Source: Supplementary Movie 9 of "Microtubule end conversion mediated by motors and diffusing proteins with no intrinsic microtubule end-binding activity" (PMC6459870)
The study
The authors rebuild part of the kinetochore-microtubule interface from purified proteins, with no cells. They combine the plus-end-directed kinesin CENP-E with different microtubule-associated proteins on beads, and ask how these mixtures interact with the walls and ends of microtubules.

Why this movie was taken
It is the test of EB1 as the partner of CENP-E. Beads about 1 µm wide, fixed to the coverslip, carry GFP-tagged truncated CENP-E (motor domains) and GFP-tagged full-length human EB1 (green; yellow where it overlaps red). Microtubules, stabilised with GMPCPP and labelled with HiLyte647, are red and free to move in solution with ATP. CENP-E walks towards plus-ends, so a gliding microtubule moves minus-end first and its trailing end is the plus-end. One microtubule is labelled MT1. Single field, epifluorescence; the methods give one image every 4 s for this assay. The movie plays 65 times faster than real time; no clock is printed. Scale bar 3 µm.

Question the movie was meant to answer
How do microtubules move on, and stay attached to, beads carrying CENP-E and EB1 over time?

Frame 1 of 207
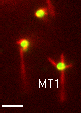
Each bead is a minimal stand-in for a kinetochore's outer surface, carrying two proteins that grip microtubules differently. Truncated CENP-E burns ATP to step toward the plus-end; because the bead is fixed, this stepping should push the microtubule past it, minus-end first. EB1 has no motor activity and binds the lattice through its calponin-homology domains. In cells it concentrates at growing ends, but these GMPCPP-stabilised polymers are not expected to grow or shorten, so any displacement should reflect transport or diffusion. The test comes when the trailing plus-end reaches the bead and CENP-E runs out of track: can EB1 help hold that end, or does the microtubule let go?

At the start, the beads have already captured microtubules. The lower bead, strong in GFP, bears several projecting segments, including MT1, which extends about 5 µm to one side; a short segment opposite may be the same polymer crossing the bead, which would mean wall binding, or a separate microtubule. The left bead also holds a long microtubule, and a faint haze toward the upper bead suggests that another is attached there but tilted out of focus. The far parts look broad and faint, probably because only the bead anchors them and their free ends swing thermally or leave focus. One frame cannot reveal polarity or motion.

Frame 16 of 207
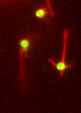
CENP-E is driving MT1 along its wall across the lower bead. The segment opposite the label is the same polymer: as the labelled arm shortens from about 5 to 1.5 µm, measured from the bead centre, the opposite arm lengthens by about the same amount and the total stays near 6.6 µm. This is transport, not growth or shrinkage. Given CENP-E's directionality, the lengthening arm carries the minus-end, and the short tail still to cross is the plus-end.

MT1 shows no clear reversal, which argues against simple diffusion, but its pace is uneven: quick at first, nearly stalled midway, then faster again. At 4 s per frame it averages roughly 60 nm/s, well below the 140–180 nm/s reported for single truncated human CENP-E motors, which also pause and vary widely in speed (PMC8905165). EB1 binding might add drag, but poorly oriented or inactive motors could also slow it.

The same bead's two other short microtubules barely move. They may be end-held or stuck; with no transport seen, these frames cannot tell which.

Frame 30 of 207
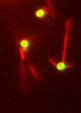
MT1 has run out of wall, and the bead has kept hold of its end. CENP-E pulls the last tail across within about 20 s: the tail is almost gone by frame 18 and absent by frame 21, while the leading arm lengthens from about 5 to 6.5 µm, close to the whole polymer. Transport then stops, and MT1 stays anchored for the remaining 36 s or so, its far end swinging slightly. By CENP-E's directionality, the held end is the plus-end. Motors with no track ahead cannot move MT1 further, so retention probably reflects CENP-E dwelling at the end, EB1 bound to the last stretch of lattice, or both. The bead hides that contact, so a short wall overlap remains possible, and 36 s does not yet show durability.

The left bead captures another microtubule from solution at about frame 28. Microtubule signal around it rises by roughly a quarter within one frame and stays up; a bright short segment then projects on one side, while a new haze on the other suggests that most of this polymer is tilted out of focus. The lower bead's two short neighbours still pivot without net transport, and a short free microtubule drifts in.

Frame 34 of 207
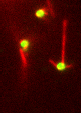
The bead still holds MT1 by its end. Over these 16 s its pivoting arm stays about 6.5 µm long, and no tail reappears on the other side, so the contact has neither slipped nor reversed. The far end swings by roughly half a micron while the base stays at the bead, as expected of a thermally agitated polymer held at one point. This brings retention to about 50 s, but does not separate EB1's grip from CENP-E dwelling at the end.

The microtubule that the left bead captured around frame 28 may be starting to move. Its bright segment lengthens from about 2 to 2.9 µm beyond the contact, roughly 55 nm/s and close to MT1's average, but unevenly, dipping back at frame 32. CENP-E could be driving it along its wall. However, the haze opposite indicates that the rest of the polymer is out of focus, so a change of tilt could bring more of the segment into view and mimic transport.

The free microtubule is gone by frame 31 without visible capture, having probably diffused out of focus.

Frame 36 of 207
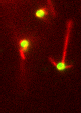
The left bead's newly captured microtubule is wobbling at its contact rather than advancing, which weakens the hint of directed transport. Over 8 s its bright segment draws back toward the bead by roughly 1 µm, losing most of the earlier extension, while the older, faint long microtubule still projects beyond it. A CENP-E-driven polymer should not back up, and GMPCPP-stabilised lattice should not depolymerise this fast. The haze on the opposite side persists, so the polymer is probably rocking about the bead and changing how much of it lies in focus. Sliding back on EB1 or weakly attached motors would look similar.

MT1 remains held by its end, now for nearly a minute. Its far end sweeps sideways by about 0.8 µm, yet the base stays at the bead, the arm keeps its length and no tail reappears. The attachment therefore behaves like a flexible pivot, tolerating thermal swinging without slipping. The lower bead's two short neighbours again show no net transport.

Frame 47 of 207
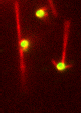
The left bead's recently captured microtubule swings down into focus and proves to be long and bound along its wall. An arm of over 6 µm, until now only a haze on that side of the bead, becomes sharp within one 4 s frame, in line with the bright segment opposite; together they span about 10 µm. So sudden a change is tilting, not gliding or growth. Before it, the bright segment wandered between about 2 and 3 µm without net progress. From frame 44 it lengthens to more than 3 µm, so CENP-E may be starting to drive it, although the tilt could supply some of that length.

MT1 is still held by its end, now for about 100 s. Its length is steady and no tail reappears, so the bond outlasts repeated thermal swinging, though EB1's share remains untested without a CENP-E-only comparison.

Of MT1's short neighbours, the one nearer the left bead loses about 0.5 µm of projecting length in the last 8–16 s. That could be CENP-E starting to pull it in, or just tilt; the other neighbour does not move.

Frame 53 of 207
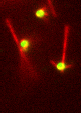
CENP-E now appears to be driving the left bead's long microtubule along its wall. The upper arm shortens from more than 6 to about 4.5 µm in 24 s, mostly in the first 16 s, while the sharp end of the opposite arm advances by about 1 µm before fanning out of focus. By frame 53 the two arms have swung in opposite directions, as expected of one stiff polymer pivoting on the bead. The pace, roughly 80–90 nm/s, is somewhat above MT1's earlier average. If CENP-E is responsible, the shortening arm carries the plus-end, though some tilt may contribute.

MT1's hold has probably slipped backward. Its arm keeps its length until frame 51, then loses about 0.6 µm over 8 s as a short stub appears on the bead's far side and persists. CENP-E should not step that way, so thermal sliding on diffusive EB1 or weakly bound motors is a better guess. The contact therefore looks mobile rather than locked, correcting my picture of a slip-free pivot, although tilt plus a separate fragment could mimic it.

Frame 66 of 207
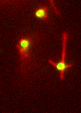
MT1 now slides back and forth along the lower bead, with its attachment switching between end-holding and wall-binding. The stub grows to about 1.2 µm from the bead centre by frame 55, vanishes at frame 56 as the main arm regains its full length, then returns from frame 60 and reaches about 2 µm by frame 66. The two arms sum to a nearly constant length throughout, which confirms the backward slip suspected earlier and excludes tilt plus a stray fragment. The forward return covers about 0.85 µm in a single 4 s frame, over 200 nm/s and more than three times the pace of the first crossing. That is fast for CENP-E hauling under the same load, so a thermal jump on EB1 or weakly bound motors is at least as likely, as it is for the backward moves.

The left bead's microtubule keeps moving one way: its upper arm shrinks from about 4.5 to 1 µm, roughly 70 nm/s with pauses. With the reciprocal lengthening seen when both ends were sharp, this makes CENP-E transport likely, though the opposite arm is now too blurred to measure. MT1's short neighbours show no net transport, so the earlier hint of pulling-in was probably tilt.

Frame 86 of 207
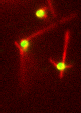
MT1 is diffusing along the bead rather than simply being towed, reversing several times without letting go. Its tail, about 2 µm from the bead centre at frame 66, is drawn in by frames 69–70, while the opposite arm reaches almost the whole polymer length. Within one frame, at 71–72, it jumps back by about 1.1 µm. It recovers some ground by frame 75, slides back again to a peak tail of nearly 3 µm at frame 78, and then alternates in both directions, ending near 2 µm at frame 86. Single 4 s steps of 0.5–1 µm in both directions exceed the first crossing's pace. Such near-symmetry favours thermal sliding, probably through EB1 and weakly bound motors, with CENP-E perhaps engaging only intermittently.

The left bead's recently transported microtubule loses its visible trailing arm by frame 68, so its end has probably reached the bead; a stub near the same site at frame 81 may be that end slipping back, or tilt. Over frames 79–81 a different arm, over 8 µm long, comes into view toward the upper bead, far too fast for gliding. A haze has lain there since the start, so an already-bound polymer has probably tilted into focus. The lower bead's short microtubules remain bound without clear net transport.

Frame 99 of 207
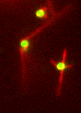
MT1 makes its largest excursion yet, sliding from near end-holding to near mid-wall in the direction that CENP-E should oppose. After a brief forward move that shortens the tail to about 1.5 µm by frame 88, the tail grows to about 4 µm by frame 99 while the opposite arm shrinks from nearly 6 to under 3 µm, so total length is conserved. The slide is not steady: MT1 loses about a micron in the first 8 s and jumps forward by about 0.6 µm between frames 92 and 93 before slipping back again.

This irregularity points to diffusion rather than a motor running backward. From frame 66 to 99 the 4 s steps scatter by about 0.45 µm, more than twice as much as in the first crossing, equivalent to a diffusion coefficient of roughly 0.02 µm²/s. Unbiased wandering at that rate accounts for the net slide, so the original polarity need not be wrong. Thermal sliding on EB1, which binds GMPCPP lattice well (PMC2761489), or on weakly bound motors is the likely route; CENP-E seems mostly disengaged.

At the left bead, a stub beside the lower arm disappears by about frame 93, through sliding or tilt. The lower bead's short microtubules stay put.

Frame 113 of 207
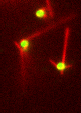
CENP-E now has the direction of travel it should have: MT1 runs back across the lower bead toward end-holding, following its first crossing. After about 8 s with no net movement, the tail shortens from about 4.1 to 1.1 µm from the bead centre while the opposite arm lengthens from 2.4 to 5.5 µm, so total length is again conserved. The run averages about 50–60 nm/s, with a near pause around frames 108–111 and a final step of about 0.9 µm in 8 s. Backward steps never exceed about 0.2 µm.

The repeated direction supports the original polarity assignment, with motors re-engaging after a diffusive phase. The manner of movement supports it too: the frame-to-frame scatter falls to roughly half that of the preceding slide, and the net advance is about three times what random steps of this size would be expected to give. Diffusion alone is therefore a poor explanation, though a single run chosen by eye cannot exclude it. Either way, the bead recovered the wall without losing the polymer.

A short segment also emerges beside the left bead, perhaps the other end of its lower microtubule sliding or tilting into view. MT1's short neighbours only pivot.

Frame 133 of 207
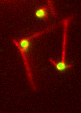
CENP-E has probably finished hauling MT1 back to its end, and the bead again holds that end without releasing it. MT1's tail shortens by frame 116 and is hidden by the bead from frame 120, while the opposite arm lengthens from about 5.5 to 6.2 µm, then to about 6.5 µm by frame 126, nearly the whole polymer. The tail stays hidden for the remaining 52 s or so, even as the far end swings and blurs. Small slips under the bead would be invisible. Repeated arrival at the same end favours a plus-end-directed bias over pure diffusion, with EB1 perhaps keeping hold whenever motors detach. Transport slows on arrival, to roughly 25 nm/s, as might happen when fewer motors reach the remaining lattice.

At the left bead, the lower arm almost vanishes at frame 126, then appears about 6 µm long by frame 133, while the short segment beside it changes little. That favours tilt over sliding for the arm's changes. MT1's short neighbours stay bound without net transport.

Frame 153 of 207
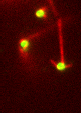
The bead keeps MT1's end for another 80 s, bringing this episode of apparent end-holding to about 130 s and making it the longest so far. The arm measures about 6.5 µm at both ends of the interval and no tail emerges. Most of it blurs out at frame 140, but the full length is back by frame 143, as expected of a tilting polymer with its base retained. Several motors and EB1 molecules probably share the contact, so some can rebind while others hold, though their number cannot be read here and a small slip beneath the bead would be hidden.

At the left bead, the short segment and lower arm form nearly one straight line at frame 133, so they are probably a single wall-bound microtubule. Its short end then draws in by roughly 1 µm between frames 140 and 153, with a pause midway, until little projects beyond the bead. CENP-E may be pulling a trailing plus-end toward end-holding, but the blurred lower arm prevents a length check, leaving diffusion or tilt possible. MT1's short neighbours stay put.

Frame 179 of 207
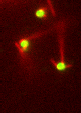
The bead still holds MT1 at its presumed plus-end, extending this episode to nearly 4 minutes, almost twice its length at the last note. No tail emerges, and whenever the arm is sharp it measures about 6.3–6.5 µm. By frames 175–179 its outer part blurs while the base stays at the bead, as expected of a thermally tilting polymer rather than a failing attachment. Such persistence, after earlier backward slides, suggests a self-restoring contact: EB1 probably tethers the last lattice while CENP-E corrects small slips. The two roles cannot be separated here.

At the left bead, the microtubule's short end re-emerges by roughly 1 µm between frames 166 and 170, then stays out. My suggestion that CENP-E was pulling it toward end-holding is therefore weaker: it may have slid back, as MT1 did, or simply tilted into view, and the blurred lower arm again prevents a length check. MT1's short neighbours fluctuate without net transport.

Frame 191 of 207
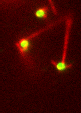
The lower bead still holds MT1 at its presumed plus-end, taking this end-holding episode to about 4.7 minutes. The arm's outer part blurs again at frame 183, then sharpens until the whole polymer is visible at frame 191, about 6.5 µm long and with no tail across the bead. Its far end swings sideways by roughly 1 µm in the last 16 s, pivoting about the bead, so thermal motion turns the polymer without pulling it free. Nothing new separates EB1's tethering from CENP-E's correction of slips.

At the left bead, the lower microtubule's short end draws in between frames 185 and 189, leaving little exposed, then partly re-emerges by frame 191. Such back-and-forth argues against steady CENP-E transport and fits diffusive sliding or tilt; the blurred opposite arm cannot settle which. The bead's upper arm gradually becomes visible to over 6 µm at a nearly constant angle, probably by tilting into focus. MT1's short neighbours remain bound without net transport.

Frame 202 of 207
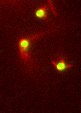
MT1 stays held by its end until at least frame 198, but its arm then tilts so far out of focus that the contact can only be inferred. The whole polymer is visible at frame 193. From frame 194 the outer arm fans out and dims while the stretch nearest the bead stays visible at the same site, as before in this hold. Between frames 198 and 199 the remaining arm vanishes within 4 s, leaving a faint blur on that face of the bead and, by frame 202, a clear stub at the same site. This fits a thermally pivoting microtubule swinging away from the coverslip, with its base still attached. No tail emerges, so backward sliding is unlikely. If the hold persists, this end-holding episode is near 5.5 minutes, but release at frame 199 with a short fragment left behind cannot be excluded until the arm returns in full.

At the left bead, the lower microtubule's short end is hidden again by frame 193 and stays hidden as the polymer pivots. CENP-E pulling or tilt could explain this. The upper arm sharpens to about 7 µm at frame 200, then blurs within 8 s, again favouring tilt. MT1's short neighbours stay bound.

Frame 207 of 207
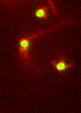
The movie ends with MT1's fate at the bead unresolved. Over these last 20 s its full arm never returns. Only a short stub persists on the lower bead's face toward the upper bead, fading into faint blur within about 1 µm. It could be the base of a still-held MT1 tilted out of focus, which the persistent blur mildly favours, or a separate short microtubule left after release. End-holding is therefore secure only to frame 198, just over 5 minutes; the 5.5 minutes I gave last time remains conditional.

The left bead shows how much tilt can hide: its upper arm extends to about 7 µm at frame 203, dims, then returns at frame 206 along nearly the same line. MT1's short neighbours stay bound, the one nearer the left bead nearly vanishing before reappearing.

Overall, MT1 reached its presumed plus-end, slid back diffusively and returned without detaching. This fits CENP-E supplying directional bias and EB1 a mobile tether, but their separate contributions need comparison with CENP-E-only beads.

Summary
CENP-E steps toward microtubule plus-ends, so a fixed bead should push a stabilised microtubule past it minus-end first; EB1 adds a non-motor grip. MT1 crossed the lower bead along its wall at about 60 nm/s and reached its presumed plus-end by about 80 s (frame 21). The bead held that end for about 2 min, until MT1 slipped backward near 200–208 s. MT1 then wandered along the bead with many reversals, passing between wall-binding and end-holding, its two arms changing reciprocally while total length stayed near 6.6 µm. This left it near mid-wall at about 392 s (frame 99). It then ran forward again, its tail hidden by about 476 s (frame 120), and stayed end-held until at least 788 s (frame 198). Thereafter the arm went out of focus, leaving its fate unresolved at 824 s. CENP-E probably supplied the directional bias while EB1 helped keep a mobile hold, but the movie cannot separate them.

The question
The movie answers this partly. On beads carrying CENP-E and EB1, MT1 glided along its wall, became end-held, slid back to wall-binding by diffusion and returned, without visible release for about 13 min. Frames 1–21 show the first crossing, 21–51 the first hold, 51–99 the loss of end-holding and diffusive sliding, 99–120 the return, and 120–198 the longest hold, just over 5 min. The attachment was therefore long-lived but mobile rather than locked. The left bead offers a second, less clear crossing: a microtubule about 10 µm long landed near frame 28, tilted into focus at frame 47, and moved one way at roughly 80 nm/s until its trailing end reached the bead by about frame 68; tilt obscures its later fate. In the study's CENP-E-only movie, microtubules glide across beads and most beads are bare later on, which suggests that a partner is needed for lasting retention. Limits remain: one clear microtubule, inferred polarity, a contact hidden by the bead, and an uncertain ending. No EB1-only beads are shown.

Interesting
1. MT1 seems to switch between directed and diffusive movement. In both forward crossings the 4 s steps scatter by about 0.2–0.25 µm around a steady advance; between them, in frames 66–99, they scatter by about 0.45 µm in both directions, equivalent to roughly 0.02 µm²/s, and unbiased wandering accounts for the net backward slide. CENP-E may largely disengage there, leaving EB1, which binds GMPCPP lattice well (PMC2761489), or weakly bound motors. I am fairly confident of the diffusive phase, less so of what carries it. Polarity-marked microtubules, faster imaging and beads in ADP or with EB1 alone would test it.

2. MT1 kept returning to the same end, and its last hold outlasted the first. CENP-E may correct slips, making the end contact self-restoring. EB1 was not seen to concentrate at non-growing ends in other work (PMC2761489), so a special grip on the tip need not be assumed. Confidence is low to moderate, since diffusion could revisit an end. Hold times and slip distances across many microtubules, with EB1 titrated or its microtubule-binding domain mutated, would show whether each protein matters.

3. The lower bead's two short microtubules stayed bound for the whole movie, pivoting without clear net transport. They may already be end-held, or stuck to inactive motors. I am confident of their persistence but not its cause. Polarity marks would identify the bound end; adding ATP after capture without nucleotide would test whether motors can move them.

